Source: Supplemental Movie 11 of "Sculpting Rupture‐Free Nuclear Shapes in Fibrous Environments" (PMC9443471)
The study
The authows seed cells on suspended, fibronectin-coated polystyrene nanofibers of controlled diameter, spacing and number, which imitate fibrous extracellular matrix, and ask how the fibers affect cell spreading, contractile force and the shape of the nucleus.

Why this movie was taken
It belongs to the part on cells attached to several closely spaced fibers of one diameter, for comparison with cells on one or two fibers. The label reads "Cell spreading on seven 350 nm diameter suspended nanofibers". The thin horizontal lines are the nanofibers; the bright vertical lines labelled 2000 nm at left and right are the thicker support ("strut") fibers, to which the thin fibers are fused. The cells are probably untreated C2C12 mouse myoblasts, though the movie does not name them. It is a single panel of transmitted-light time-lapse (20x objective) with no fluorescent marker. Frames were taken every 1-3 min; the printed clock (h:min) runs from 00:00 to 01:00. Scale bar 50 µm.

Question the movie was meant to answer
How do cell shape and the fibers in contact with the cell change over time when a cell is attached to many parallel fibers?

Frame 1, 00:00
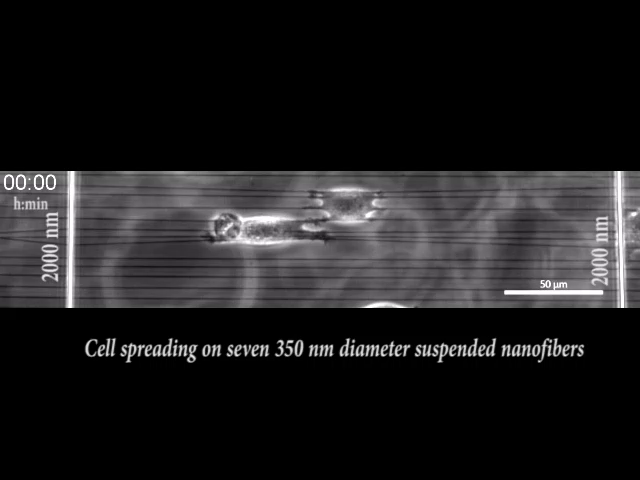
The system is a pair of adherent cells, probably C2C12 myoblasts, hanging on a ladder of fibronectin-coated fibers with no floor beneath them. In cells of this kind, integrins bind the fibronectin and cluster into adhesions, actin polymerization pushes protrusions along each fiber, and actomyosin pulls the adhesions back toward the cell body. Because the thin fibers are fixed to the struts but can bend between them, their deflection gives a readout of contractile pull. The experiment asks how a cell shares spreading and tension among many parallel fibers.

At the start, attachment is under way but spreading is limited. Together the cells occupy a bundle of seven fibers: the compact upper cell holds the upper four by short corner extensions, its neighbor the lower four, so one fiber is shared. The upper cell's free edges curve inward, as expected for a contractile cortex suspended between discrete anchors. The neighbor is already stretched along its fibers, with dark, thickened tips that are probably cytoplasm ensheathing them. A rounded body about 15 µm across sits at the neighbor's outer end; it may be an unspread part of that cell, a newly settled cell, or a mitotic or dying one. The fibers flanking the bundle are straight, while its uppermost and lowest fibers tilt inward by 1-2°, suggesting slight pull already.

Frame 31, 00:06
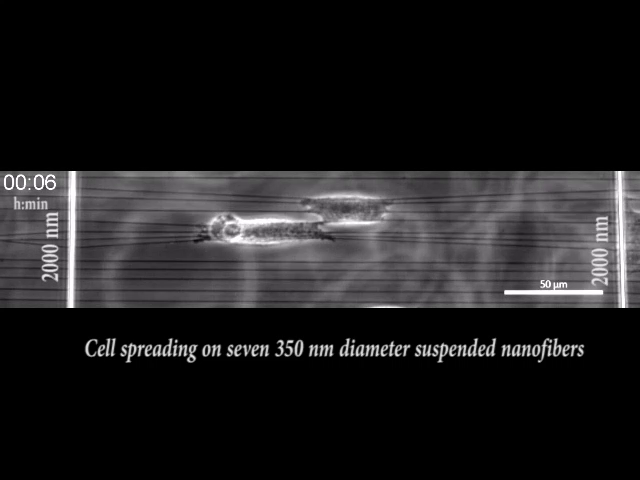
Both cells are spreading by filling in the spans between fibers, and their pull on the bundle is rising. The upper cell's curved free edges move outward toward its extensions, so its full-width body lengthens from about 24 to 38 µm while its tip-to-tip length grows only from about 38 to 47 µm. Actin-driven sheets are probably advancing between neighboring fibers, with cytoplasm flowing in behind. The elongated cell does the same at the end near the upper cell, where a deep notch between two extensions largely fills, and dark fingers lengthen on several fibers at its other end.

As the upper cell lengthens, its top edge moves inward by about 1.6 µm. The inward tilt of the uppermost fiber grows from about 1° to 2-3° at the struts, and the lowest fiber under the elongated cell steepens too, while untouched fibers above and below stay straight. Actomyosin tension transmitted through the adhesions is the likely cause: the cells spread along the fibers while squeezing them together from both sides. The rounded body stays round and in place, so its state remains unresolved.

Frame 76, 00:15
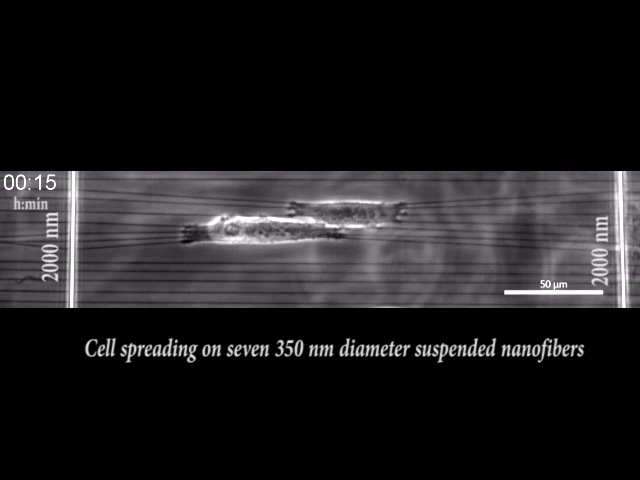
Both cells are now extending at both ends along several fibers at once, and the pull across the fibers is growing. From tip to tip, the upper cell lengthens from about 47 to 61 µm and its neighbor from about 72 to 84 µm, so they overlap further side by side. Their ends become blunt fronts with short dark fingers on individual fibers, probably where actin-driven protrusions wrap each fiber and form new adhesions; C2C12 protrusions on single suspended fibers do coil around them (PMC10497540). By 00:15 a short finger from the upper cell's lower side has reached one further fiber.

The upper cell's top edge moves inward by roughly 2 µm and the neighbor's lower edge rises by about 1 µm, while the uppermost and lowest fibers tilt to about 3-4° and the free fibers stay straight. That supports actomyosin contraction continuing from both sides during spreading.

The rounded body flattens progressively into the elongated cell's outline, leaving a low bump. This argues against a dying cell; it may be an unspread part of the same cell or a second cell spreading over its neighbor.

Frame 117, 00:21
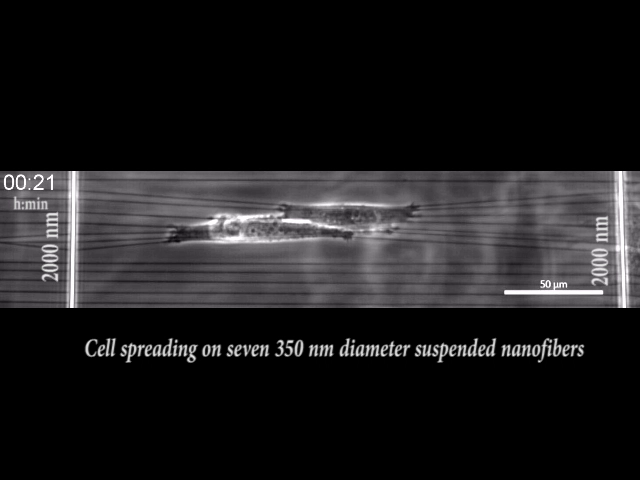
Both cells continue to spread along the fibers from both ends, thinning as they lengthen, and now reach sideways for more fibers. From tip to tip, the upper cell goes from about 60 to 73 µm and its neighbor from about 84 to 95 µm. The fastest ends are the two outer ones, facing away from the overlap, at a little over 1 µm/min, a rate compatible with actin-driven protrusion. The neighbor's inner tip advances only about half as far; whether contact with the upper cell slows it cannot be told here.

The neighbor's bump sends a thin process up to the next fiber by 00:18, and a dark tip spreads along that fiber by 00:21. The upper cell likewise adds fingers on lower fibers, narrowing the gap between the cells. In other work, cells including C2C12 recruit parallel fibers by such lateral protrusions (PMC7374753). The bright rims shrink and granular cytoplasm becomes more visible, as expected in phase-type contrast when rounded cells flatten.

The upper cell's top edge moves inward by about 1.2 µm, the same 0.2 µm/min as before, and the uppermost fiber tilts to about 4°. Sideways squeezing therefore continues alongside lengthening.

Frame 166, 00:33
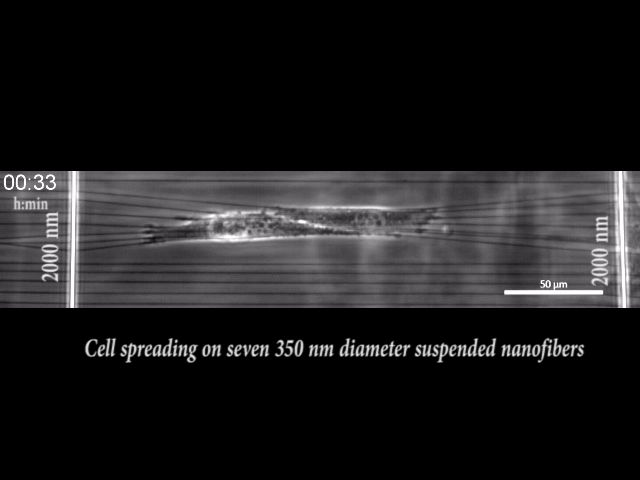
The two cells keep extending along the fibers while recruiting more of the bundle and closing the space between them. Their outer ends advance about 10-12 µm at a nearly steady 1 µm/min, taking the pair from about 128 to 150 µm end to end. The continued fingers on individual fibers suggest repeated protrusion and adhesion formation rather than one burst of spreading. The process from the neighbor's bump lengthens along its fiber and a new finger appears on the next fiber up by 00:30; the upper cell's outer end appears to reach the lowest fiber by 00:33. The bump loses its distinct outline as its material spreads.

Where the cells overlap, the upper cell's forked inner end fills in and the neighbor's upper margin moves up against it, reducing the gap to a short sliver. The neighbor tapers to a thin dark wedge beneath this seam. Contact or overlap is likely, but fusion or a formed junction is not shown.

The upper cell's top edge moves inward by only about 1 µm in 12 minutes, half its earlier rate, and the lower edge rises slightly. The outer fibers still steepen, to about 5-7°, while the free ones stay straight. Squeezing has slowed, but the contractile load has not relaxed.

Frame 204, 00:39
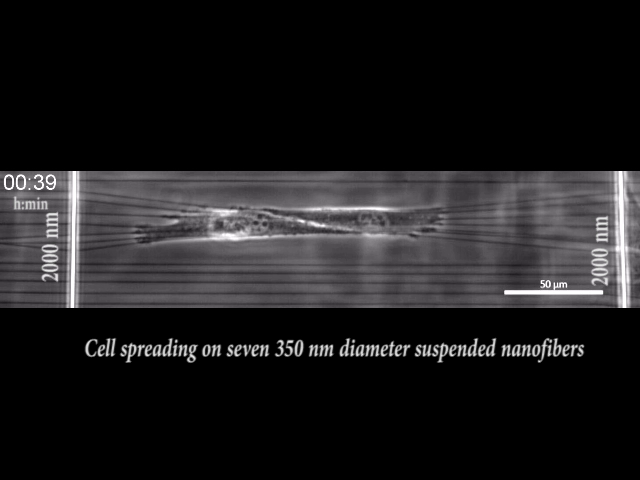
The cells slow at their leading tips while adding and filling in lagging fibers. The outermost tips gain only about 3-4 µm in six minutes, slower than the earlier 1 µm/min. Meanwhile, the neighbor's extension on an upper fiber and the upper cell's extension on its lowest fiber each advance about 8-9 µm. Beside the upper cell's inner tip, a short dark process from the neighbor reaches the uppermost fiber at 00:36, and by 00:39 dark material lies farther out along it, so the neighbor now appears to touch all seven fibers.

The cell bodies also flatten further. A rounder outline with dark spots sharpens in the upper cell and is probably its nucleus with nucleoli. In the neighbor, scattered dark spots gather into a few larger ones beside the rounded outline where the bump sank. These are probably vesicles or droplets, and the rounded outline is the better candidate for the nucleus.

The bright seam between the cells persists, arguing against merging there. The top edge moves inward by less than 0.5 µm, yet the outer fibers steepen at the neighbor's end to about 7°: as its fingers move outward, a similar deflection is held over a shorter free fiber. Contractile tension is held and may be rising.

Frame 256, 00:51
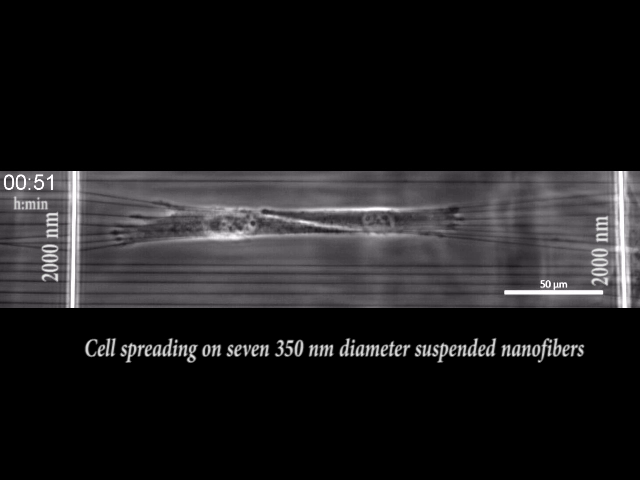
Both outer ends extend fast again while the nuclear outlines shift by only 2-3 µm, so the pair is stretching outward rather than migrating as a unit. The leading tips gain roughly 8-12 µm in 12 minutes, taking the pair from about 158 to 180 µm. The lagging extensions also advance about 13-15 µm, and the neighbor's fingers thicken on the two uppermost fibers, probably by new actin-driven protrusion and adhesion.

At the overlap, the upper cell's inner tip stands out as a blunt, dark end but stays within about 2 µm of its earlier position, so it neither advances like the outer ends nor clearly withdraws. Contact with the neighbor, which now lies along the same fibers ahead of it, could hold it there; the bright seam persists.

Further flattening sharpens the upper cell's nucleus. In the neighbor, the cluster of dark spots moves about 6 µm to the edge of the rounded nuclear outline, which supports vesicles rather than nucleoli.

The cell edges move inward no further, but at the neighbor's end the uppermost and lowest fibers tilt more steeply, from about 7° to 8-9°. With the free segments shortening, holding the fibers inward probably takes as much or more contractile force.

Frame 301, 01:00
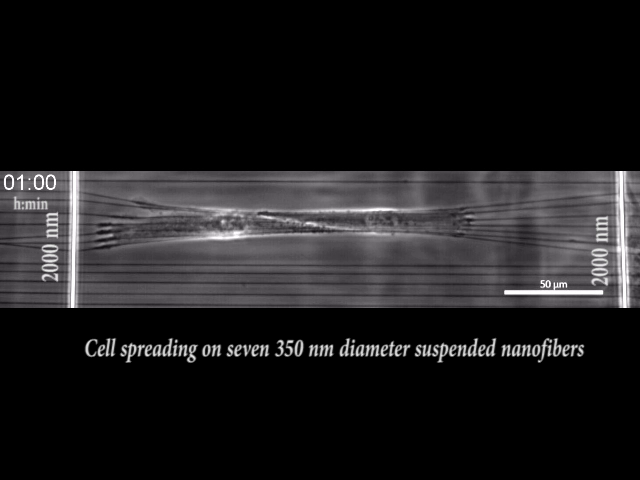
Both cells are now evening out their fronts, with lagging extensions catching up to the leading tips. At the neighbor's outer end, the leading finger gains about 7-8 µm in 9 minutes while the finger on the lowest fiber gains about 14 µm, so four adjacent fingers end almost level, a comb with two shorter sets on the upper fibers. The upper cell's outer end also squares off as its lower extension draws level. Actin-driven protrusion and new adhesions on each fiber probably spread the pull over more anchors. The pair reaches about 190 µm, still short of the struts.

The bright seam shortens and breaks into beads, so the cell margins probably press closer or overlap; fusion is not shown. The neighbor's dark spots disappear between 00:51 and 00:54, and both nuclear outlines blur, through vesicle movement, flattening or a focus shift.

The cell edges stay in place, but the uppermost fiber at the neighbor's end steepens further, to about 10°, while the fibers at the upper cell's end hold near 6° and untouched fibers stay straight. Contractile tension is maintained across the bundle, with the outermost fibers bent most; in cells on three to five fibers, the outermost fibers also carry the highest force (PMC7374753).

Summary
Adherent cells, probably myoblasts, spread by coupling protrusion along fibronectin-coated fibers to pull across them. In cells like these, actin drives protrusion, integrin adhesions grip the fiber, and actomyosin tension bends it. None of these molecules is labelled here.

At 00:00 one cell is compact and held at its corners on four fibers; its neighbor is already elongated on four, one of them shared, with a rounded body at one end. By 00:15 both extend along several fibers, the rounded body is flattening, and the outer fibers tilt increasingly toward the cells. From 00:18 the neighbor reaches sideways to further fibers. Through 00:33 the cells lengthen at close to 1 µm/min per outer end and meet side by side, while the upper margin moves inward by about 6 µm and the lower margin rises by about 5 µm. Around 00:39 the leading tips slow as lagging extensions fill in, then advance again. By 01:00 the pair has grown from about 94 to 190 µm end to end, its fronts are combs of fingers across all seven fibers, and its outermost fibers are more steeply bent than ever.

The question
The movie answers partly. On many fibers, the cells change from compact, bright bodies to a flat, elongated band with multi-fingered ends (00:00, 00:15, 01:00). Fibers are recruited one by one: each outer end goes from about four to all seven, the upper cell's by about 00:33 and the neighbor's by about 00:39. Contacted fibers are drawn together from both sides, so the band narrows in the middle while the fibers diverge toward the struts. Most inward movement occurs by 00:33, but the outermost fibers keep steepening at the neighbor's end, from about 1-2° at the start to 9-10° at 01:00. Untouched fibers above and below stay straight, which ties the bending to the cells.

Three limits remain. At least two cells share the bundle, so no cell's contribution can be isolated. Fibers can be counted at the outer ends but not reliably beneath the overlap. Spreading has not clearly stopped at 01:00.

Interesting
1. Inward squeezing slows after about 00:21 and nearly stops after 00:33, while lengthening continues and the outermost fibers steepen. As the tips approach the struts, the free fiber segments shorten, so holding similar deflection probably requires greater force; fiber crowding could also limit squeezing. The timing and the angles are fairly sure, the force change an inference. In cells on suspended fibers, force rose from three to five fibers (PMC7374753), so recruitment may contribute. Calibrated fiber-force measurements and acute myosin inhibition would test it.

2. The rounded body at 00:00 joins the neighbor's outline by 00:15, and a rounded, probably nuclear outline stays at that place to the end. The dark spots beside it move and vanish, so no second nucleus is evident there. This favors an unspread, nucleus-bearing part of the same cell over a settling cell or recent daughter, without proving it. Nuclear and membrane labels, imaged from before attachment, would decide.

3. A bright seam persists between the touching cells, and the upper cell's inner tip stays nearly still after 00:39 while the free outer ends advance. This suggests separate cells, perhaps with contact-inhibited protrusion; confidence is moderate for separateness, low for inhibition. Differently labelled membranes and comparison with isolated cells would test both.

